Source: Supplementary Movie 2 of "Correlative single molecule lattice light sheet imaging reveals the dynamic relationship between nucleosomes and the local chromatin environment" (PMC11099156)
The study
The authors track single nucleosomes in live cell nuclei while imaging the surrounding chromatin, to compare nucleosome motion with local chromatin density.

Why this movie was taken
It illustrates the paired imaging and tracking. Cells are Cos7 (monkey, fibroblast-like) stably expressing HaloTag-H2B; no drug is mentioned for this movie. Left: single H2B molecules labelled with sparse photoactivatable JF646, 20 ms per frame. Middle: chromatin (H2B labelled with JF525), deconvolved. Right: the chromatin image divided by intensity into seven density classes, one flat colour each; the colour order is not stated, and the blue surround is outside the nucleus. Circles mark tracked nucleosomes; in the matching figure their colour gives z position relative to the focal plane. Red marks are probably tracks (not stated). Printed clocks run from 0 to 2460 ms (left) and 0.0 to 2.0 s (middle). Printed Z goes from 536 to -536 nm, so the optical plane changes during the movie. Scale bar probably 1000 nm, as in the figure.

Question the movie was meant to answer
How do individual nucleosomes move, and in what chromatin surroundings does each one lie?

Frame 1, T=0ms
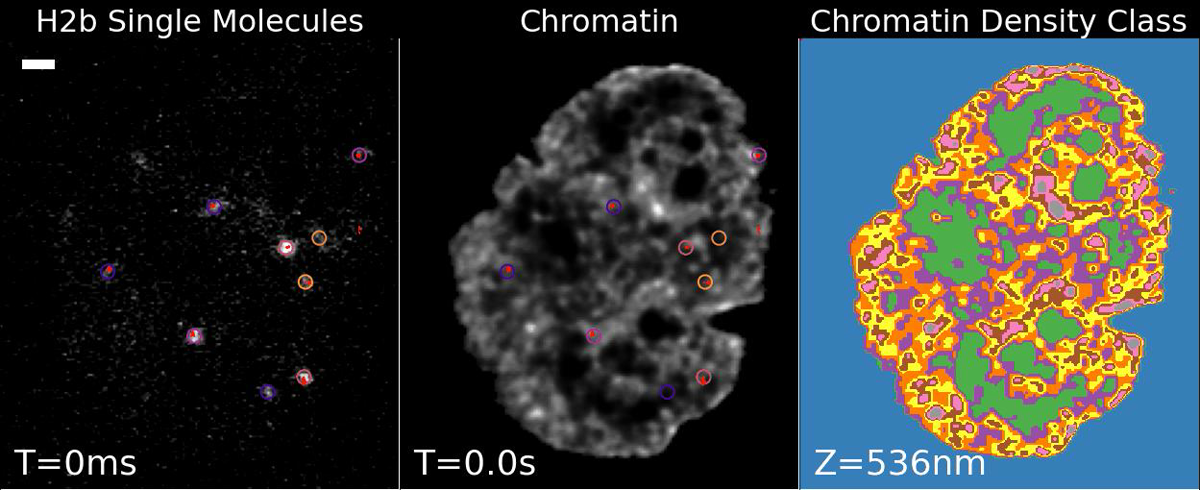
This is the nucleus of a living Cos7 cell, where DNA wraps around histone octamers to form nucleosomes. HaloTag-H2B is built into these particles, so the dense label maps how tightly chromatin is packed, while a sparse photoactivated subset reports single nucleosomes. In other live-cell work, nucleosomes jiggle locally because thermal motion and ATP-dependent activity push on a chromatin fibre that tethers them. Whether packing restrains them is disputed: chromatin at the nuclear surface moves less than in the interior [PMC6504897], yet a bulk-chromatin study found motion in the interior unrelated to compaction [PMC7168861]. The experiment tests this nucleosome by nucleosome.

The nucleus is in interphase: its chromatin forms an irregular network rather than condensed chromosomes, inside a continuous, deeply notched outline. Chromatin thickens along parts of the nuclear edge, probably as lamina-associated heterochromatin, and gathers into small compact foci. The large H2B-poor cavities are probably nucleoli or interchromatin space. The density classes nest accordingly, with small dense islands grading through intermediate chromatin into broad sparse regions.

Nine nucleosomes are marked. One sits at the nuclear edge, some lie in or beside denser chromatin, and at least two appear in sparse surroundings, though those may lie above or below this optical plane. Their mobility cannot be judged from this single time point.

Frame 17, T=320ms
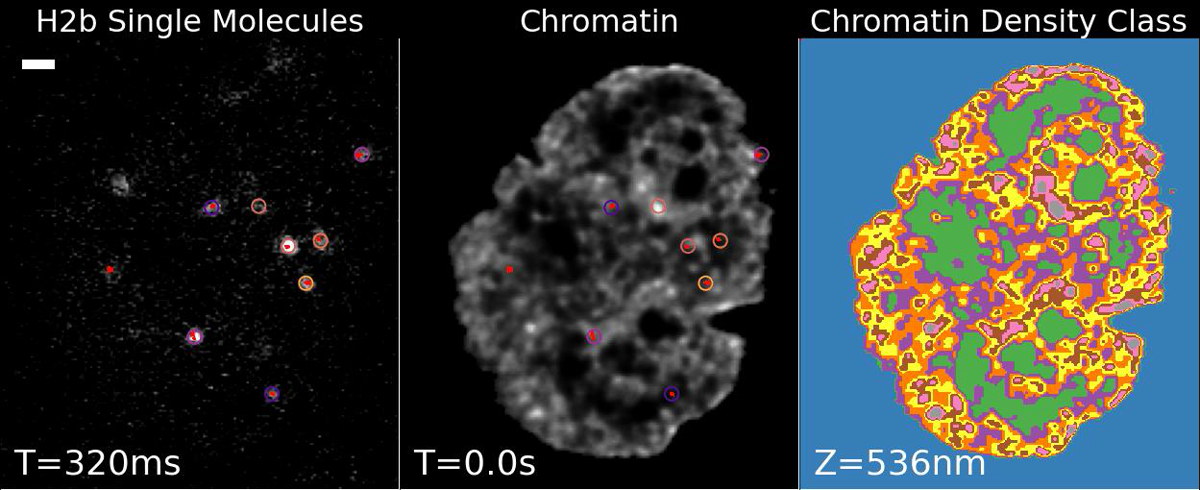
Over this third of a second, the tracked nucleosomes jitter around fixed neighbourhoods, as expected if the chromatin fibre tethers them. The brightest molecule stays within about 100 nm of its start. A dimmer one in the sparse lower region shifts about 150 nm within 60 ms, then hovers near its new position. Thermal and active forces probably drive these steps, but dim molecules are localised less precisely, so this pair cannot yet link mobility to density.

The visible set also turns over. A nucleosome near the notched side is lost after 100 ms, and a second one at the nuclear edge is marked from 20 to 240 ms with one gap, then lost. Bleaching, blinking or leaving focus explains this better than H2B leaving DNA. A molecule is newly marked over a compact focus where blurred signal appeared earlier, so it probably moved into detectable range.

Not all H2B is tethered in this way. A bright haze appears in the left part of the nucleus at 280 ms, lies about a micrometre away 20 ms later and is still visible at 320 ms. Unbound H2B moving between exposures would explain it, though separate defocused molecules could look alike.

The chromatin map is still its 0.0 s image, so its stillness does not show that the network is immobile.

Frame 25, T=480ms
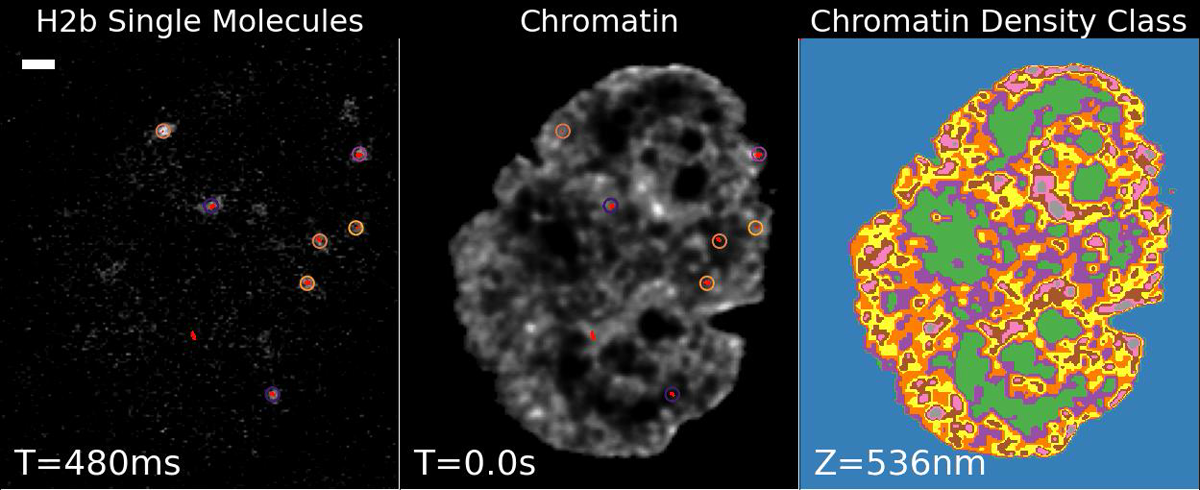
The tracked nucleosomes keep jittering around tethered positions. The one at the upper nuclear edge sat to one side of its probable track at 320 ms and is back over it by 400 ms, roughly 80 nm away. That return fits a chromatin fibre pulling it back rather than free diffusion, although dim spots carry localisation error.

The brightest molecule stays nearly fixed and bright to 420 ms, then is gone 20 ms later. This abrupt loss suggests its dye bleached or blinked. The bright one below it dims by 460 ms and is gone at 480 ms, which could also be defocus. On the opposite side, a nucleosome unmarked at 320 ms reappears at the same place by 340 ms, probably after a brief detection gap, and is lost by 480 ms. A new molecule is marked at the upper-left edge from 460 ms. At the notched-side edge, signal returns from 360 ms at the site that lost its mark at 240 ms, so that nucleosome probably only dropped below detection.

The molecule over the compact focus is marked only intermittently, so my earlier suggestion that it moved into range is weakened; it may be out-of-focus signal near the detection limit.

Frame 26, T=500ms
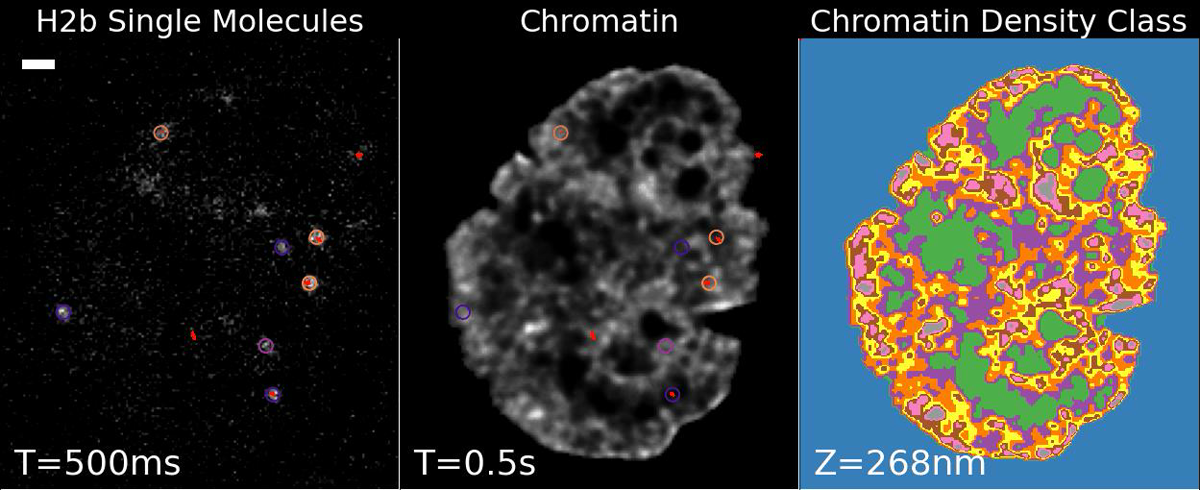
The nucleus is now shown 268 nm further along z, so this second chromatin map mainly reveals the network's architecture in depth; plane change and half a second of motion are mixed and cannot be separated. The large rounded H2B-poor cavities keep their places across both planes, which supports nucleoli or other sizeable chromatin-excluding bodies. Compact chromatin is rearranged more finely: a sharp central focus gives way to a broader patch, and a different dense clump appears in the lower nucleus, so some domains are probably thinner than the plane spacing. The left edge lies slightly further out, while the outline beside the lost upper-edge nucleosome lies further in, leaving its probable track outside; an obliquely cut, curved nuclear surface explains this better than retraction.

Three nucleosomes drop out and three others are marked within this single 20 ms step, about twice the usual turnover, probably because focus changed. One of the new marks is dim and lies within about 200 nm of the brightest molecule's former site, so it could be a neighbour. Four persist, with shifts from almost none to roughly 160 nm, still consistent with tethered jitter plus localisation error.

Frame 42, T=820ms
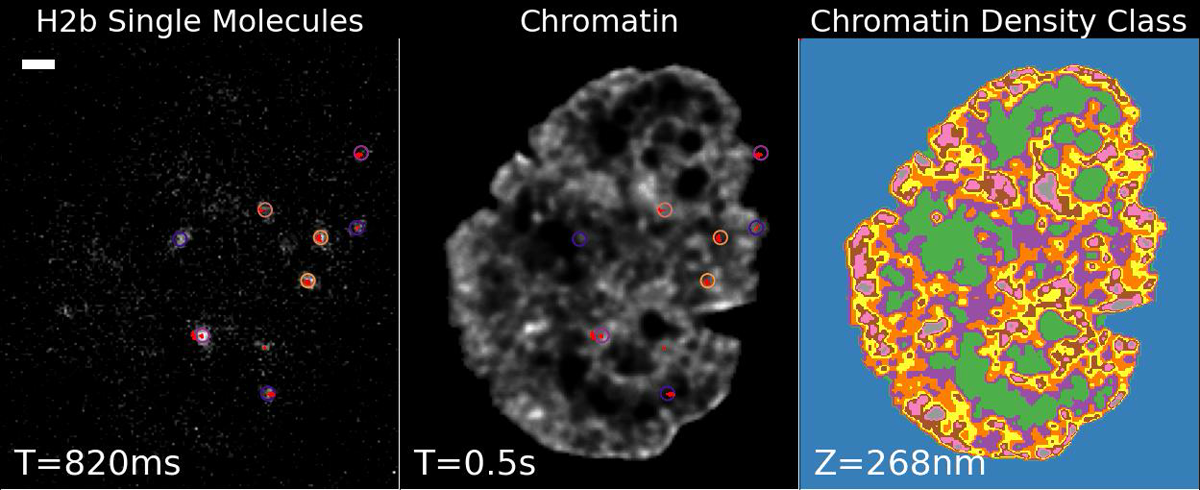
Bound nucleosomes continue to explore small, tethered territories: two on the notched side and one in the lower nucleus persist, ending roughly 100-150 nm from their 500 ms positions without sustained travel. An upper-central nucleosome is now marked almost continuously from 520 ms and also holds its place. A lower-central nucleosome unmarked at 500 ms is bright again from 520 ms, about 200 nm beside its earlier track, and then stays nearly fixed. A local chromatin shift could explain this, but so could the plane change or a neighbouring molecule.

The upper-edge nucleosome I called lost is marked again on and off from 520 ms, so it was only intermittently detected. The left-edge molecule stays bright to 800 ms and is unmarked 20 ms later; the faint haze left there makes defocus as plausible as bleaching.

More mobile signals appear too. A bright haze in the upper-left nucleus shifts about 0.6 µm between 520 and 540 ms, and a faint molecule over the large H2B-poor region, marked from 760 to 820 ms, hops 200-330 nm between exposures, several times farther than the bound nucleosomes step. Both suit unbound H2B, though out-of-focus molecules could mimic it. The chromatin map is still its 0.5 s image.

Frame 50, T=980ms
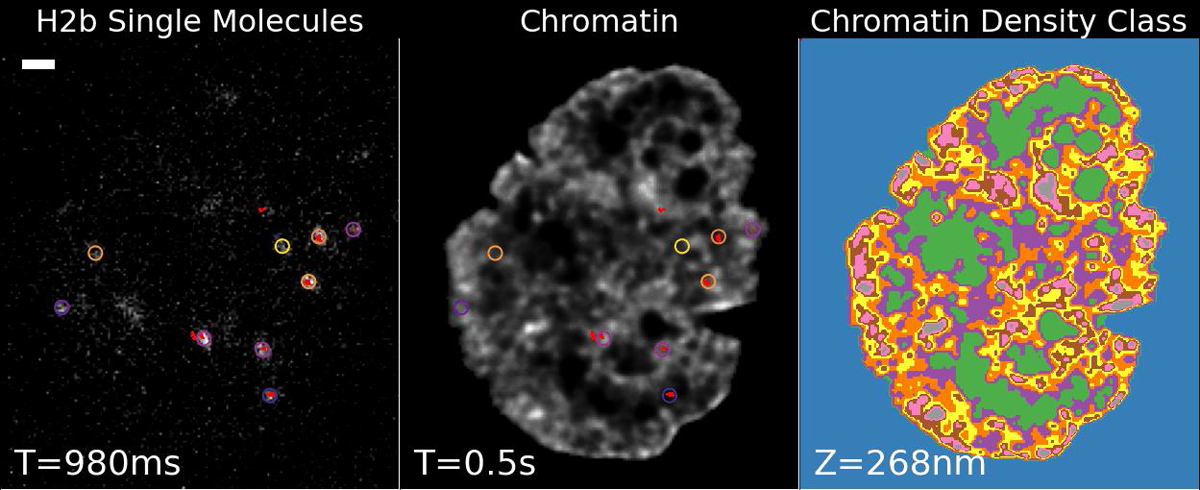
Two behaviours now separate clearly: bound nucleosomes stay on their tethers while a few H2B signals come and go too fast to follow. Two nucleosomes on the notched side, the bright lower-central one and one in the lower nucleus each finish within about 100 nm of where they were at 820 ms, without sustained travel. A fifth, at the rim of an H2B-poor cavity, is marked again at 840 ms on its old track, so it had only dropped below detection.

By contrast, a molecule over the large H2B-poor region vanishes within 20 ms, and at 900 ms a hazy streak over a micrometre long appears nearby for a single exposure. Unbound H2B diffusing during the exposure would explain the streak, but so would overlapping defocused molecules.

A left-edge molecule is marked again by 980 ms near the earlier haze; if it is the same one, defocus or blinking is likelier than bleaching. The chromatin map is unchanged from 0.5 s.

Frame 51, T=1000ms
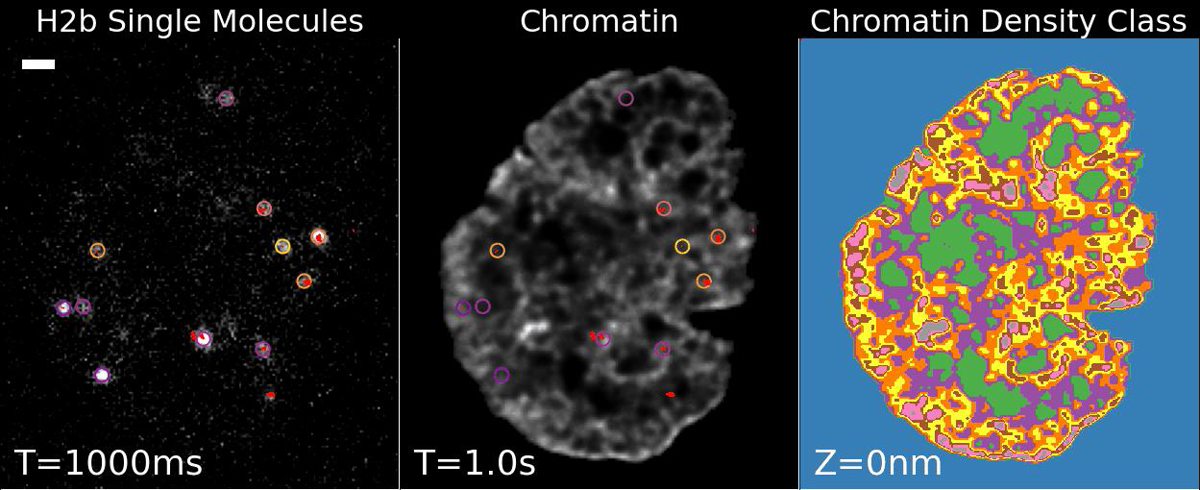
The nucleus is sampled 268 nm further along z again, so architecture in depth and half a second of motion remain mixed. The dense clump left of the lower-central nucleosome persists as an elongated domain, and dense chromatin still lines much of the left edge, suggesting that these compartments span both planes. The upper-central patch breaks up, consistent with finer structure varying in depth.

The nuclear outline reaches about 100 nm or more further out on the left and lies 0.2-0.8 µm further in along parts of the notched side, while interior structures stay in register. Seven nucleosomes stay marked, shifting from almost none to roughly 150 nm in no shared direction, so a plane cutting slanted nuclear walls fits better than the whole nucleus sliding.

The left-edge molecule sharpens and brightens in place, strengthening defocus as the reason for its earlier loss. Several notched-side nucleosomes also brighten within this step while the one nearest the notch dims, as expected if focus moved toward some and away from others. A very bright molecule appears in the lower left within 20 ms, through refocusing or photoactivation. An upper-central nucleosome is marked again on its old track; two others drop out.

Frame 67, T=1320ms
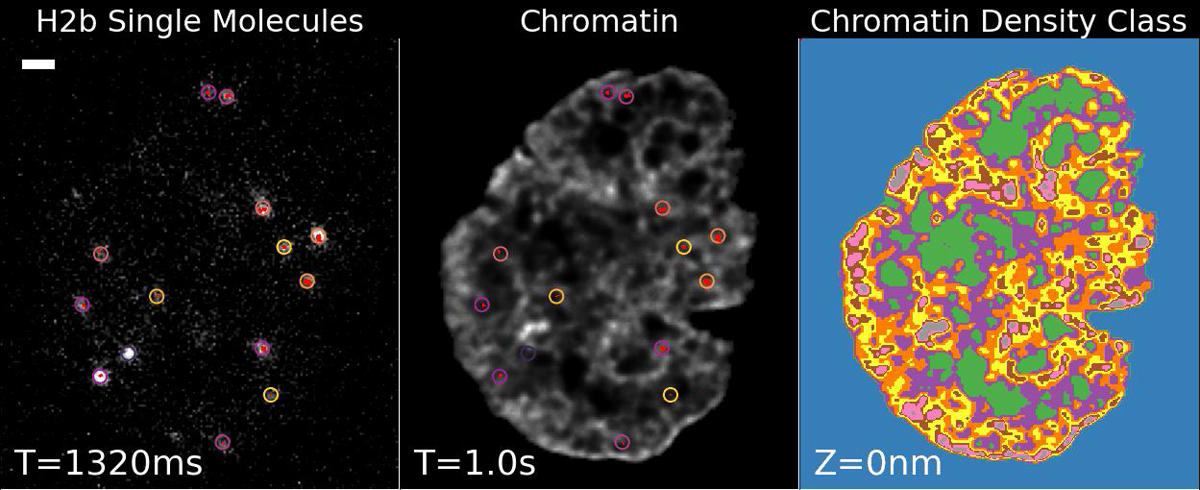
Bound nucleosomes keep to their tethers: four on the notched side, one in the lower nucleus and one near the left edge stay marked, each finishing within roughly 100 nm of its starting place. The very bright lower-left molecule also holds its position for 320 ms, so it is probably H2B in a chromatin-bound nucleosome. Near the upper edge, a neighbour is detected intermittently about 0.6 µm from the established nucleosome, and the pair neither converges nor separates clearly.

The lower-central nucleosome remains bright and nearly fixed to 1300 ms, then is gone 20 ms later. With no earlier dimming, bleaching or blinking is likelier than gradual defocus. Another bright molecule appears between it and the lower-left one in the same 20 ms, more than 2 µm away, so photoactivation is likelier than movement of the same nucleosome.

Hazy signals shift through this region from 1100 to 1220 ms, with a bright compact spot for a single exposure at 1200 ms, consistent with unbound H2B or defocused molecules. The chromatin map remains its 1.0 s image.

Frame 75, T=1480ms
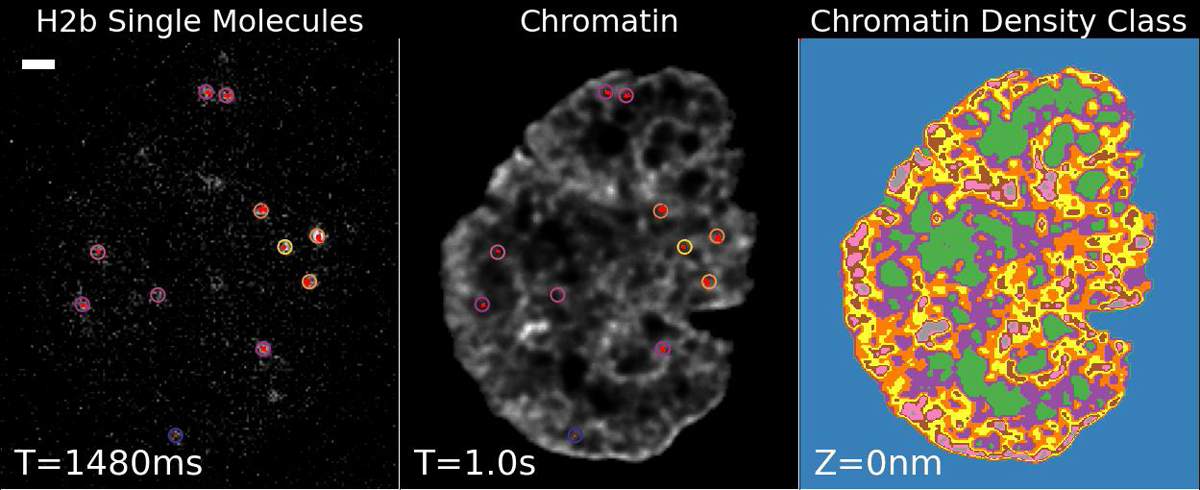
Bound nucleosomes remain tethered: the four on the notched side, one in the lower nucleus, the upper-edge pair and two near the left edge each finish within about 150 nm of their 1320 ms positions, without drifting together. The pair is still roughly half a micrometre apart.

The very bright lower-left molecule, still sharp at 1380 ms, is gone 20 ms later with no visible haze left behind, and its bright neighbour vanishes between 1340 and 1380 ms. Such abrupt losses fit dye bleaching or blinking. By contrast, a lower-nucleus molecule unmarked by 1460 ms leaves faint haze at its site, so it has probably gone out of focus or below detection.

In the central nucleus, haze at 1340 ms is followed by an elongated blur over a micrometre away, then a compact marked spot there at 1400 ms and another about 400 nm away by 1460 ms. Mobile H2B pausing briefly could produce this sequence, but so could different defocused molecules. The chromatin map is still its 1.0 s image.

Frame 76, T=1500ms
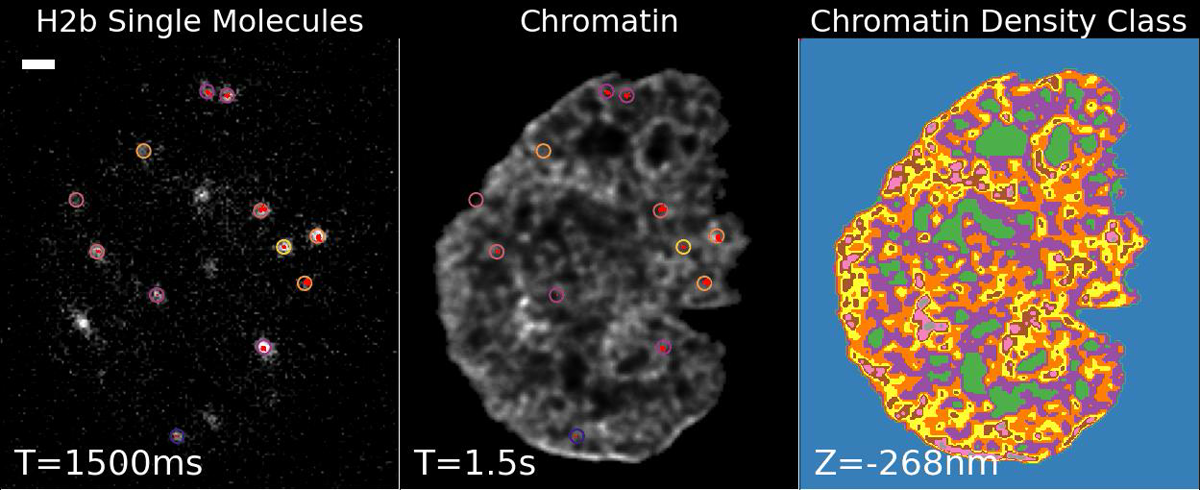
The nucleus is now sampled another 268 nm along z, so most chromatin differences mix architecture in depth with half a second of motion. The two upper H2B-poor cavities persist but look smaller, and the broad sparse central region breaks into finer patches, as expected if the plane cuts these bodies nearer their ends. The dense clump left of centre continues as a branched domain. The outline again lies further out on the left and further in along parts of the notched side while the interior stays in register, as expected if the plane cuts slanted nuclear walls.

Ten nucleosomes stay marked with no shared drift. The one nearest the notch crosses its probable track in 20 ms, by roughly 170 nm, consistent with tethered jitter plus localisation error. The lower-nucleus molecule brightens in place, probably by refocusing. A left-edge molecule is lost while a bright, unmarked spot appears about half a micrometre away, too far for a bound nucleosome to move in one exposure, so a second molecule is likelier. Two others become marked at or near the upper-left edge, where the outline has moved outward.

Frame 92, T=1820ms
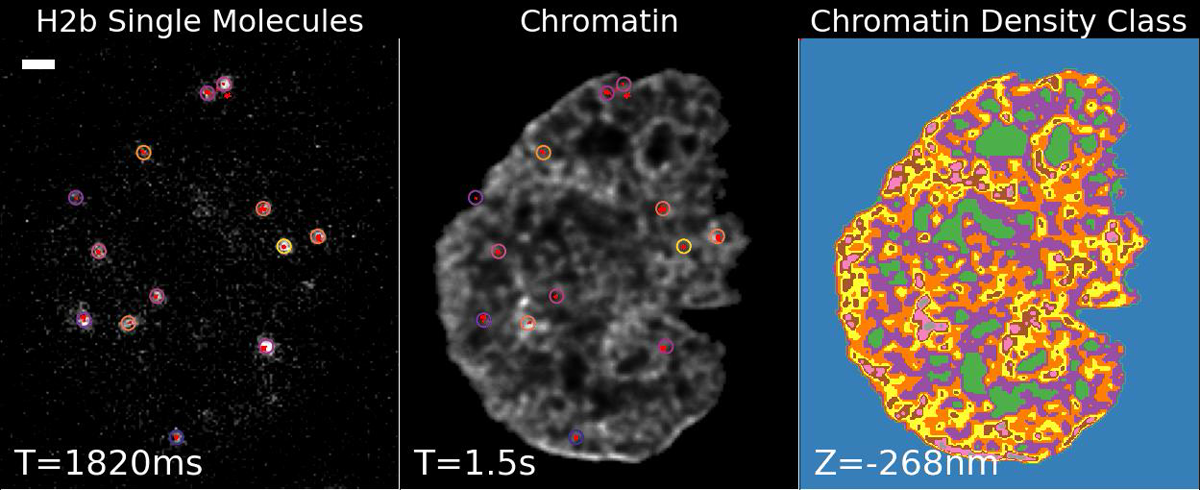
Bound nucleosomes stay tethered across very different chromatin settings. A molecule first marked by 1560 ms lies within the densest chromatin of the clump left of centre and keeps within roughly 100 nm to 1820 ms, but nucleosomes in sparser surroundings also hold their neighbourhoods, so no density effect is evident by eye. The bright left-side molecule that was unmarked at 1500 ms also holds its place, so it is probably nucleosomal. Signal beside it stretches the spot from 1660 to 1760 ms, perhaps from a second molecule nearby.

In the upper-edge pair, the right-hand nucleosome is unmarked at 1600 ms. A brighter spot is marked about 400 nm off its track from 1620 ms and then stays put, suggesting a newly activated neighbour rather than a jump. The nucleosome nearest the notch flickers in detection and is unmarked at 1820 ms.

Central haze shifts, stretches to about 2 µm at 1720 ms and is briefly marked at 1760 and 1780 ms, again consistent with mobile H2B or defocused molecules. The chromatin map remains its 1.5 s image.

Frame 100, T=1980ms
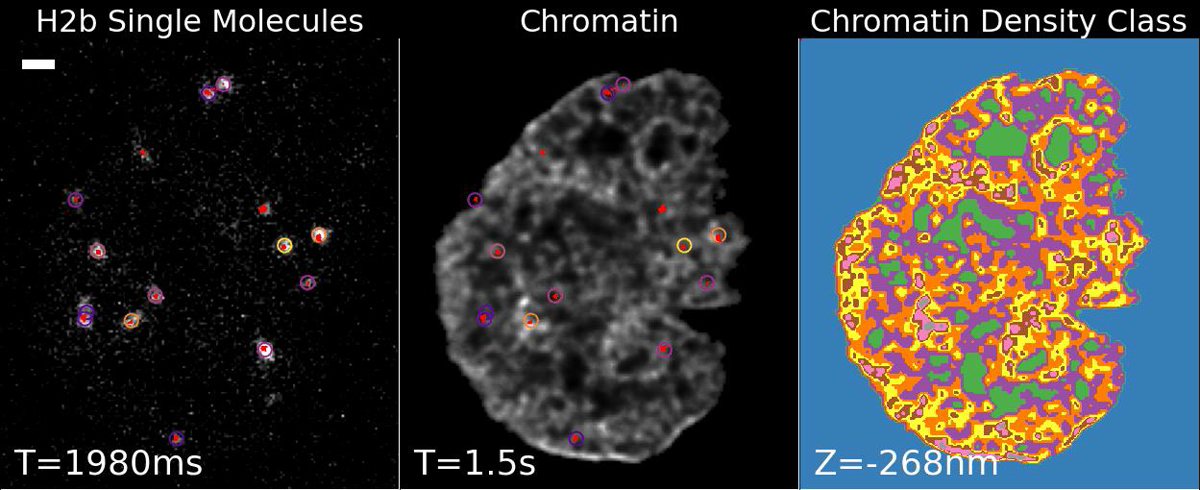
Bound nucleosomes stay tethered while mobile H2B probably passes between them. A compact haze in the upper-central nucleus shifts about 0.7 µm from 1880 to 1900 ms, then lies roughly 1 µm away and stretched by 1920 ms and another 0.8 µm on by 1940 ms, whereas most marked nucleosomes finish within about 100 nm of their 1820 ms positions. That speed suits unbound H2B, although separate defocused molecules remain possible.

Close neighbours can mimic motion. In the upper-edge pair, the right-hand molecule goes dark at 1840 ms and returns by 1860 ms. A localisation then appears between the two, and by 1980 ms both sites are marked again, so misfitted or mislinked signals are likelier than a nucleosome crossing half a micrometre. The stretched left-side spot is resolved into two marks at 1940 ms and again at 1980 ms, roughly 200-400 nm apart, supporting a second molecule there.

Beside the notch, haze sharpens into a spot marked from 1880 ms at the flickering nucleosome's site. Its depth marking differs from before, so it is either the same molecule with an unreliable depth fit while dim, or a neighbour. Two others are unmarked at 1980 ms but retain signal. The chromatin map remains its 1.5 s image.

